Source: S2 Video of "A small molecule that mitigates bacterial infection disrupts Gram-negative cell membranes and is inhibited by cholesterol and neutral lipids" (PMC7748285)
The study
The authors took a small molecule, JD1, from a chemical library screen and test what it does to Salmonella Typhimurium inside mammalian cells, to bacteria in broth, and to membranes.

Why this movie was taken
It is one of a dose series, with a vehicle (DMSO) control and several JD1 concentrations in separate movies. RAW 264.7 mouse macrophage-like cells were infected with S. Typhimurium SL1344 carrying a chromosomal sifB::gfp reporter; green is GFP from the bacteria, over a grey image of the cells (apparently transmitted light). Gentamicin, which acts on extracellular bacteria, was present throughout. This well received the lowest JD1 dose: the frames are labelled 0.06 µM, although the printed caption says 0.6 µM, probably a typing error. Single panel. Time 0 is compound addition, about 2 h after infection. One image every 30 min; the printed clock runs from 0 to 16 hours. GFP was analysed as maximum projections of five planes over 15 µm. Scale bar 20 µm.

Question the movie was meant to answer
At this dose, what happens to the bacterial GFP signal and to the macrophages over time?

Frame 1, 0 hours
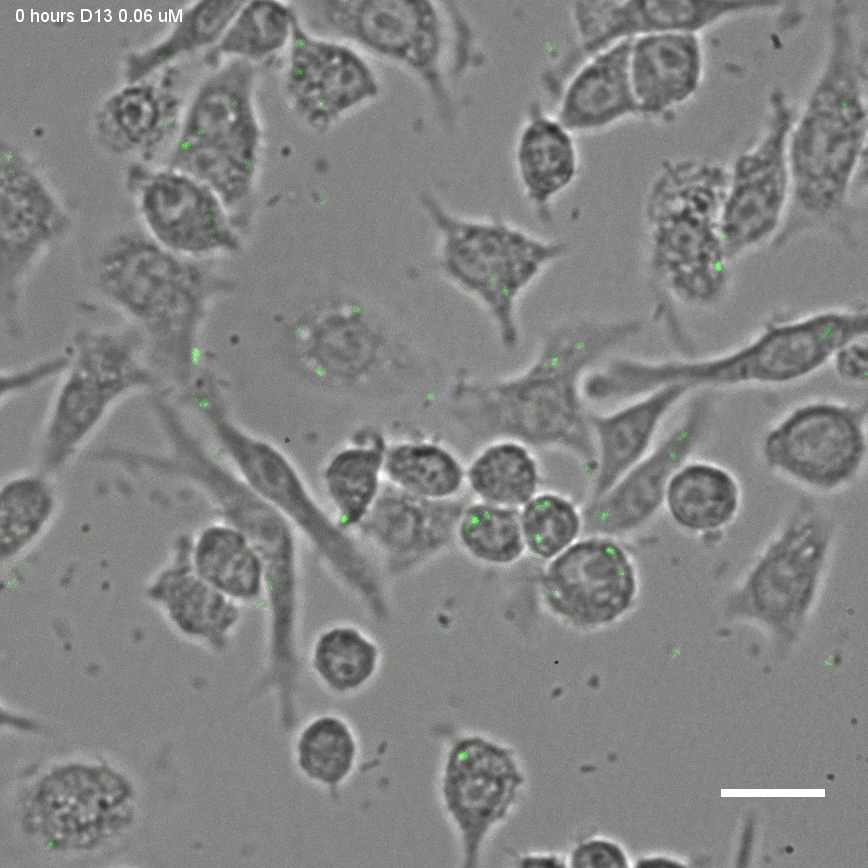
RAW 264.7 macrophages have engulfed Salmonella, and each side is now contesting the compartment that holds the bacteria. The macrophage normally acidifies the phagosome and delivers antimicrobial peptides, oxidants and lysosomal enzymes. From other work, Salmonella senses this acidic, ion-poor environment through PhoPQ and SsrAB and switches on SPI-2 genes, including sifB, whose secreted products help remodel the vacuole into a place to replicate. The sifB::gfp signal therefore reports bacteria that have induced this program, although stable GFP can outlast the bacterium's activity. Gentamicin suppresses growth outside cells, so a sustained rise should mainly reflect intracellular replication or stronger expression. The experiment asks whether the lowest JD1 dose restrains that rise or harms the host.

About two hours after infection, the bacterial load looks low: a minority of macrophages hold one to a few small GFP foci, clearest in the rounded cells of the central cluster, and many show none. Those foci are probably single bacteria or small groups early in induction. Faint specks away from cell bodies could be noise or bacteria under thin, spread cytoplasm. Unlabelled rod-like particles between cells may be uninduced or dead extracellular bacteria. Most macrophages look intact, whether spread, spindle-shaped or rounded; rounding alone does not indicate death.

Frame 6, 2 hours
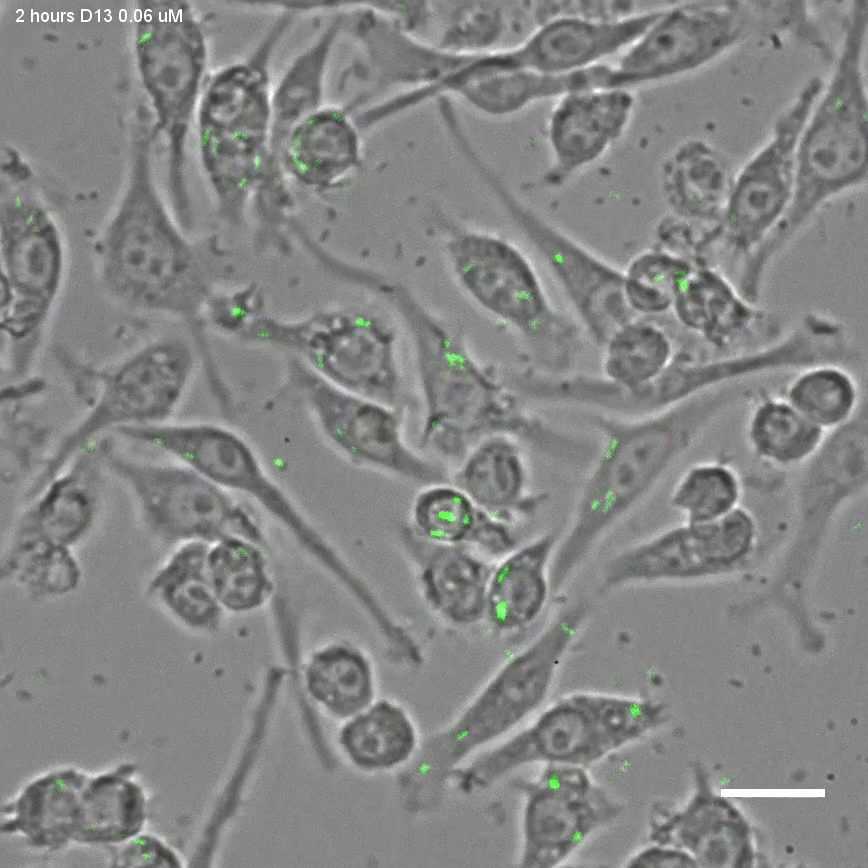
Salmonella are carrying on with SPI-2 induction, and probably early replication, inside living, mobile macrophages. The sifB::gfp signal has risen modestly and unevenly: two rounded cells in the central cluster now hold bright, rod-like foci and clumps, while many neighbours show little or none. A spindle-shaped macrophage beside the cluster, traceable throughout, went from a few faint foci to brighter groups near its nucleus. The printed hour is rounded, so about 2.5 h have passed, long enough for GFP to accumulate and perhaps one or a few divisions. Brightness alone cannot separate these, and cell rounding concentrates the projected signal.

Macrophages migrate, spread and elongate, carrying their bacteria with them, so their cytoskeleton and adhesion still work. A few look vacuolated or blebbed, but there is no widespread lysis. Foci around pale, flattened cells persist between images, supporting bacteria under thin cytoplasm. So far this dose does not visibly block induction; whether it slows it requires the DMSO control.

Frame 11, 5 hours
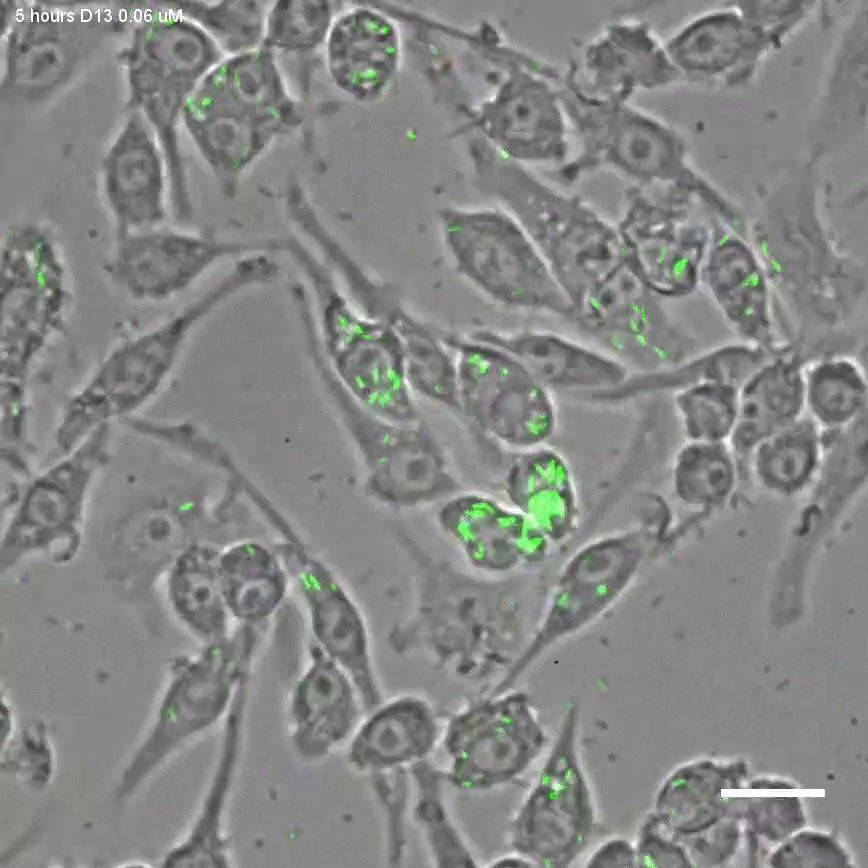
Salmonella are now replicating inside a subset of macrophages. The two rounded cells of the central cluster held a handful of separate rods each about 2.5 h ago; they stay apart at first, then come into contact and fill with rods and merged clumps, steepest in the last hour or so. Because more individual rods appear before they crowd together, division must contribute, not just brighter sifB::gfp. Perhaps two to four doublings would suffice, though saturated clumps prevent counting.

Other hosts gain less: several, including a round cell at the top edge, hold scattered rods, while many neighbours remain nearly empty. Differences in uptake, vacuole conditions and bacterial growth state probably all contribute; in other macrophage studies, some Salmonella barely divide.

The heavily loaded pair keep their outlines, so high burden has not yet visibly lysed them. A nearly GFP-free cell beneath them has become flat and granular, possibly dying or just spreading. At this dose JD1 does not stop replication; partial slowing needs the DMSO comparison.

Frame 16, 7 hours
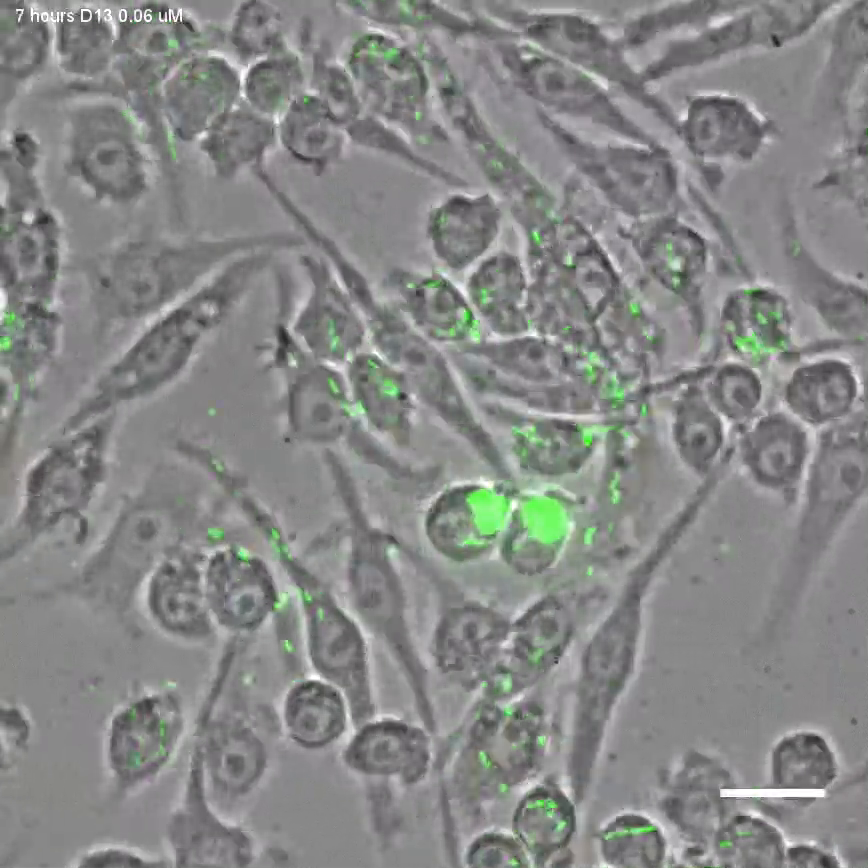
Salmonella growth is now split between two fates: packed masses in a few hosts and slow, scattered growth in most. In the central pair, separate rods merge within about an hour, then the mass compacts to one side of each cell, leaving GFP-poor cytoplasm. The vacuoles may be crowding or fusing, though the saturated signal hides individual bacteria and any further division. Both hosts keep their outlines, so heavy load still has not lysed them.

Macrophages are also proliferating. An elongated cell above the pair becomes two rounded daughters early in the interval, and a large rounded cell at upper left later gives way to several smaller ones, probably by division. Division shares out bacteria, lowering load per cell without killing.

A long, straight sifB::gfp streak crosses one lower cell; it may be a filamentous bacterium, which macrophage oxidants can induce elsewhere, or rods end to end. The flat granular cell below the pair appears compact again, favouring spreading over the death I considered.

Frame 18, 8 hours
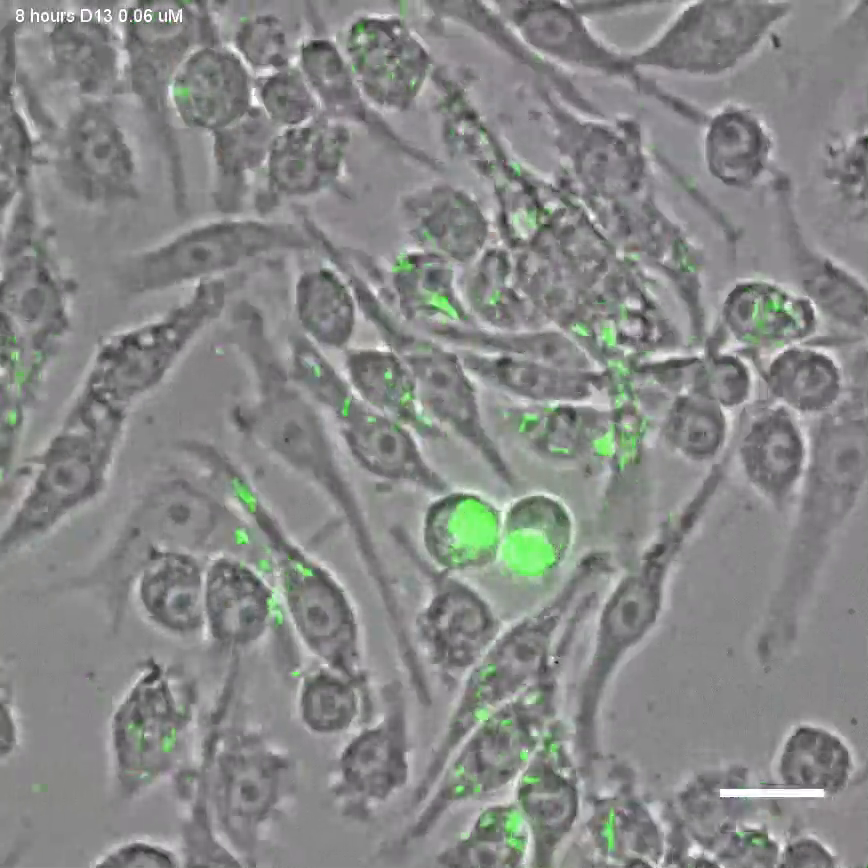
Salmonella in the two heavily loaded macrophages are now mostly massed, but only the right host holds one smooth body. In the left host separate rods still lie around the mass, first spreading and then partly drawing in, so at least some of its bacteria are clustered rather than locked in one fused vacuole. The right host's mass shifts from one pole to the other early in the interval, so either it moves within the cell or the whole cell turns. Together the masses cover about a fifth more area within the hour, which continued division would explain, although saturated sifB::gfp hides individual bacteria and its glare adds to the outline. Both hosts stay round and sharply outlined, with no visible release of bacteria.

Elsewhere, bacteria are still gaining ground locally: a host at the lower edge goes from a few rods to bright clumps, while most cells keep scattered foci with little net gain. The long streak bends and then points another way while staying roughly 7 to 9 µm long, which fits a filamentous bacterium carried round by its rounded host, though rods end to end remain possible.

A spindle-shaped macrophage left of the cluster, almost GFP-free, becomes granular and vacuolated, perhaps through macropinocytosis or stress, so bacterial load need not be the cause. Widespread host death is still absent.

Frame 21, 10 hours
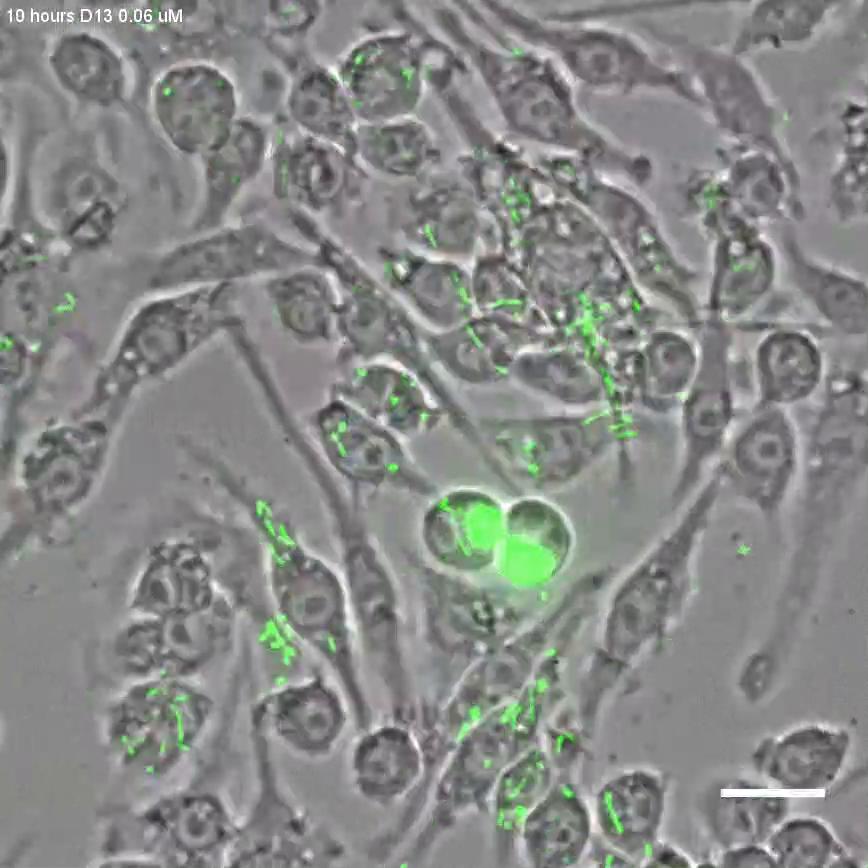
Salmonella in the two heavily loaded macrophages are diverging. In the left host the packed sifB::gfp mass loosens further, and separate rods spread through cytoplasm that had been nearly clear, so bacteria there are leaving the cluster or new ones are growing at its edge. The right host's mass stays compact and swings around the cell periphery, as if the mass moves or the host rolls. Both cells keep crisp outlines, so neither has visibly lysed, and the masses are slightly larger than before, consistent with continuing growth.

Elsewhere the burden is still scattered rods, without a general surge, but one more group is building. Beside the spindle-shaped macrophage left of the pair, a row of a few rods becomes a bright clump whose area more than doubles, probably under thin, spread cytoplasm; division and gathering could both contribute. A host at lower left shows more distinct rods as it rounds up, which suggests modest growth, though rounding also concentrates signal.

The vacuolated spindle-shaped macrophage remains attached, with a clear nucleus and fewer vacuoles, favouring reversible vacuolation over dying. Two GFP-poor neighbours at lower left turn lumpy, but host loss is not widespread.

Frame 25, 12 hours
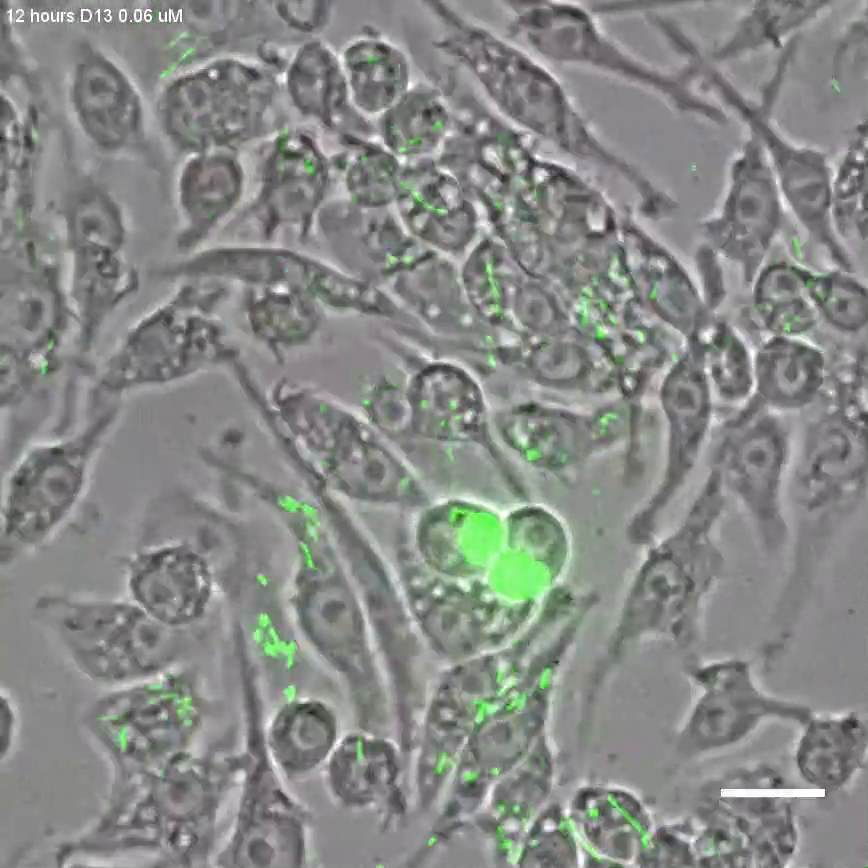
Salmonella keep expanding slowly in the two heavily loaded macrophages, while most other hosts show only survival and patchy persistence. In the pair, the sifB::gfp masses stay compact and rounded, with nuclei visible in the GFP-poor cytoplasm, yet they cover about 15% more area after two hours. Division inside tightly packed vacuoles or one large one would explain this, although glare from the saturated signal may exaggerate it. Loose rods in the left host fade or regather, then partly reappear at the mass's edge, so loosening was not the start of dispersal. Neither host has visibly lysed.

No further host fills to that degree. In the vehicle (DMSO) movie about nine large bacterial masses occupy one field by this time, so JD1 may be holding back new heavy infections here, though the fields and starting loads differ.

In the upper cluster, bright streaks give way to smaller, dimmer foci as cells rearrange, perhaps through sharing at division, clearance, lower expression or focus. A lower-edge host keeps long, curved GFP filaments about 10 µm long, favouring blocked bacterial division in some cells, although end-to-end rods remain possible.

The flat cell beneath the pair fills with vesicles yet stays spread. One lumpy lower-left neighbour also flattens, arguing against its death.

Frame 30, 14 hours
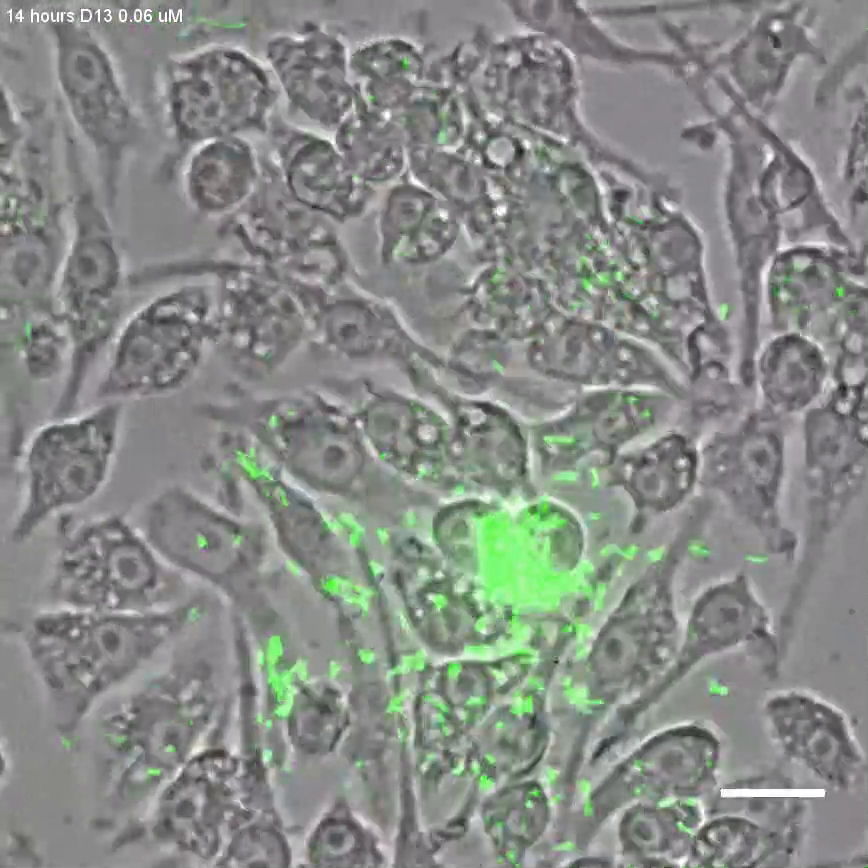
Salmonella have broken out of at least one of the two packed macrophages, so slow expansion there ended in host failure. Both masses stay compact for about two hours while their combined outline widens by roughly a fifth to a third, as expected if bacteria kept dividing, though glare contributes. Then, within a single half-hour, the smooth contour is lost, above all in the right host, and dozens of separate GFP-bright rods lie tens of micrometres away on every side. Division cannot produce that in 30 minutes, so this is release of existing bacteria. The hosts' rounded outlines partly persist, suggesting a local tear or a ruptured corpse rather than complete disintegration. Lytic death, such as pyroptosis, or mechanical bursting could explain it; neither is shown directly.

Fluid movement or swimming probably scattered the rods. Their GFP was made inside the host and may outlast killing by gentamicin, so brightness does not prove viability. Neighbours might engulf them, but rods overlying a cell are not proof of uptake.

Host proliferation continues: shortly before the release, the infected spindle-shaped macrophage left of the pair rounds up and becomes two cells, probably by division, passing most of its bacteria to one. Elsewhere, GFP foci in the upper cluster thin out, and many surviving macrophages look more vacuolated.

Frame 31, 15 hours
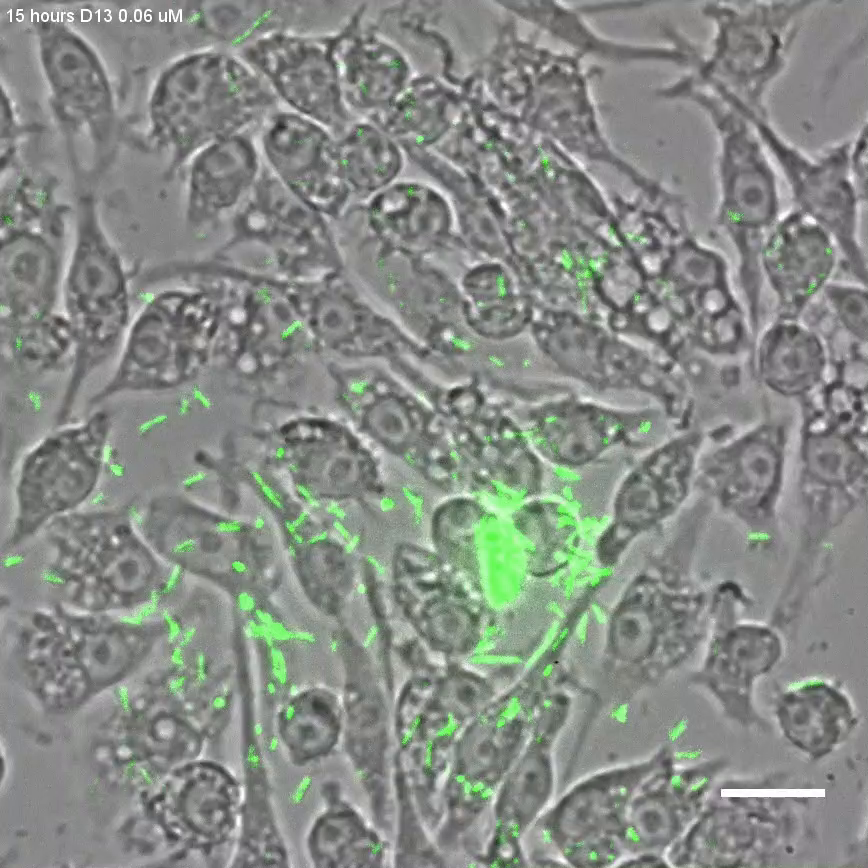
Salmonella released from the right-hand macrophage are dispersing, while its partner still holds its load. The right host is now nearly empty of sifB::gfp yet keeps a rounded outline, fringed by separate rods: it could be an intact corpse or a cell that survived expelling its load. The left host's mass is again one smooth, elongated body. So the escape came mainly or wholly from the right cell, and the left vacuole, or tight cluster of vacuoles, probably stayed closed.

Within half an hour, rods reach cells tens of micrometres farther left. That is redistribution rather than growth, probably by fluid movement, since intracellular S. Typhimurium strongly repress flagellar genes (shown in other cells, PMC9012535), though swimming is not excluded. A few rods near 10 µm long support blocked division in some bacteria. Gentamicin may already be killing those outside while their GFP persists.

Many rods line or overlie neighbouring macrophages, which could be adhesion or early uptake. Those neighbours mostly stay attached with clear nuclei, and vacuoles swell in the upper cluster, so rupture has not spread visibly.

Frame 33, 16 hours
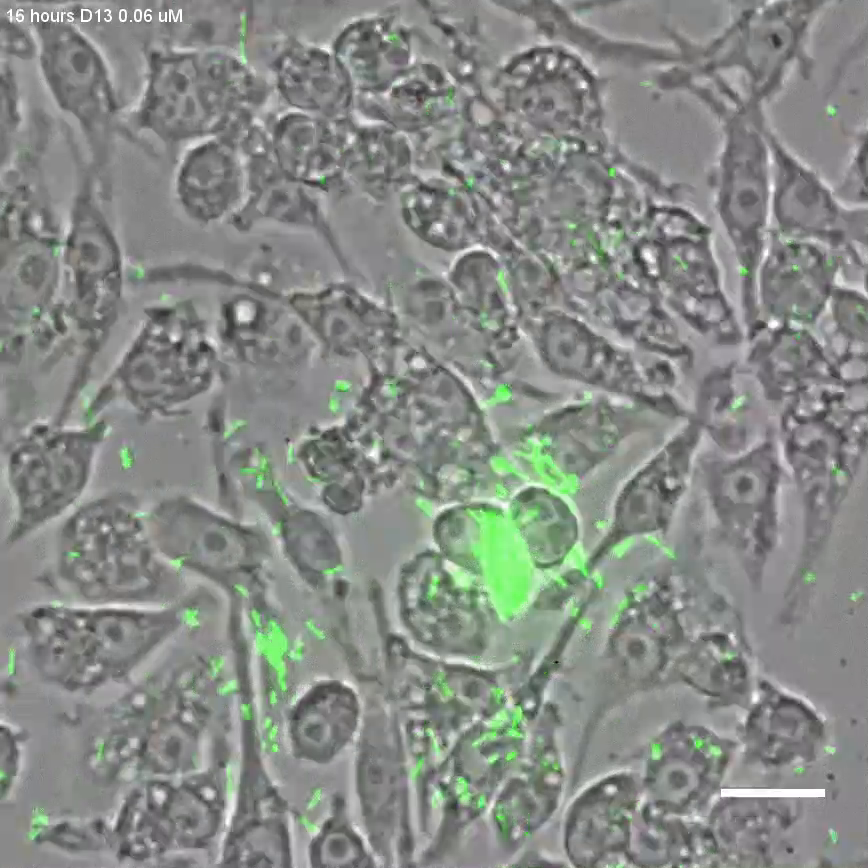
The surviving macrophages are probably beginning to collect the spilled Salmonella. Scattered rods thin out over open ground, by about half or more on the side left of the pair, while GFP-bright rods gather against neighbours, most clearly the cells just above the right host and, more weakly, those below the pair. Uptake would explain this, but sticking to cell surfaces, drift and loss of gentamicin-killed rods could too. The bright group beside the long process to the left is mostly older: it was there before the release and barely changes now.

The packed mass stays smooth and intact, so no second burst is visible. The right host still has a crisp outline and internal structure, which keeps open both an intact corpse and a cell that survived expelling its load.

A macrophage upper left of the pair rounds into lobes within half an hour, then looks dark, shrunken and blebbed, suggesting apoptosis-like death. It carried few rods, so a heavy load need not be the cause.

At this dose, then, Salmonella replicate strongly in a few hosts and persist in others, while most macrophages remain attached. In the vehicle (DMSO) movie many more hosts fill and GFP keeps climbing to this time, which points to partial inhibition here, though one field of each is thin evidence.

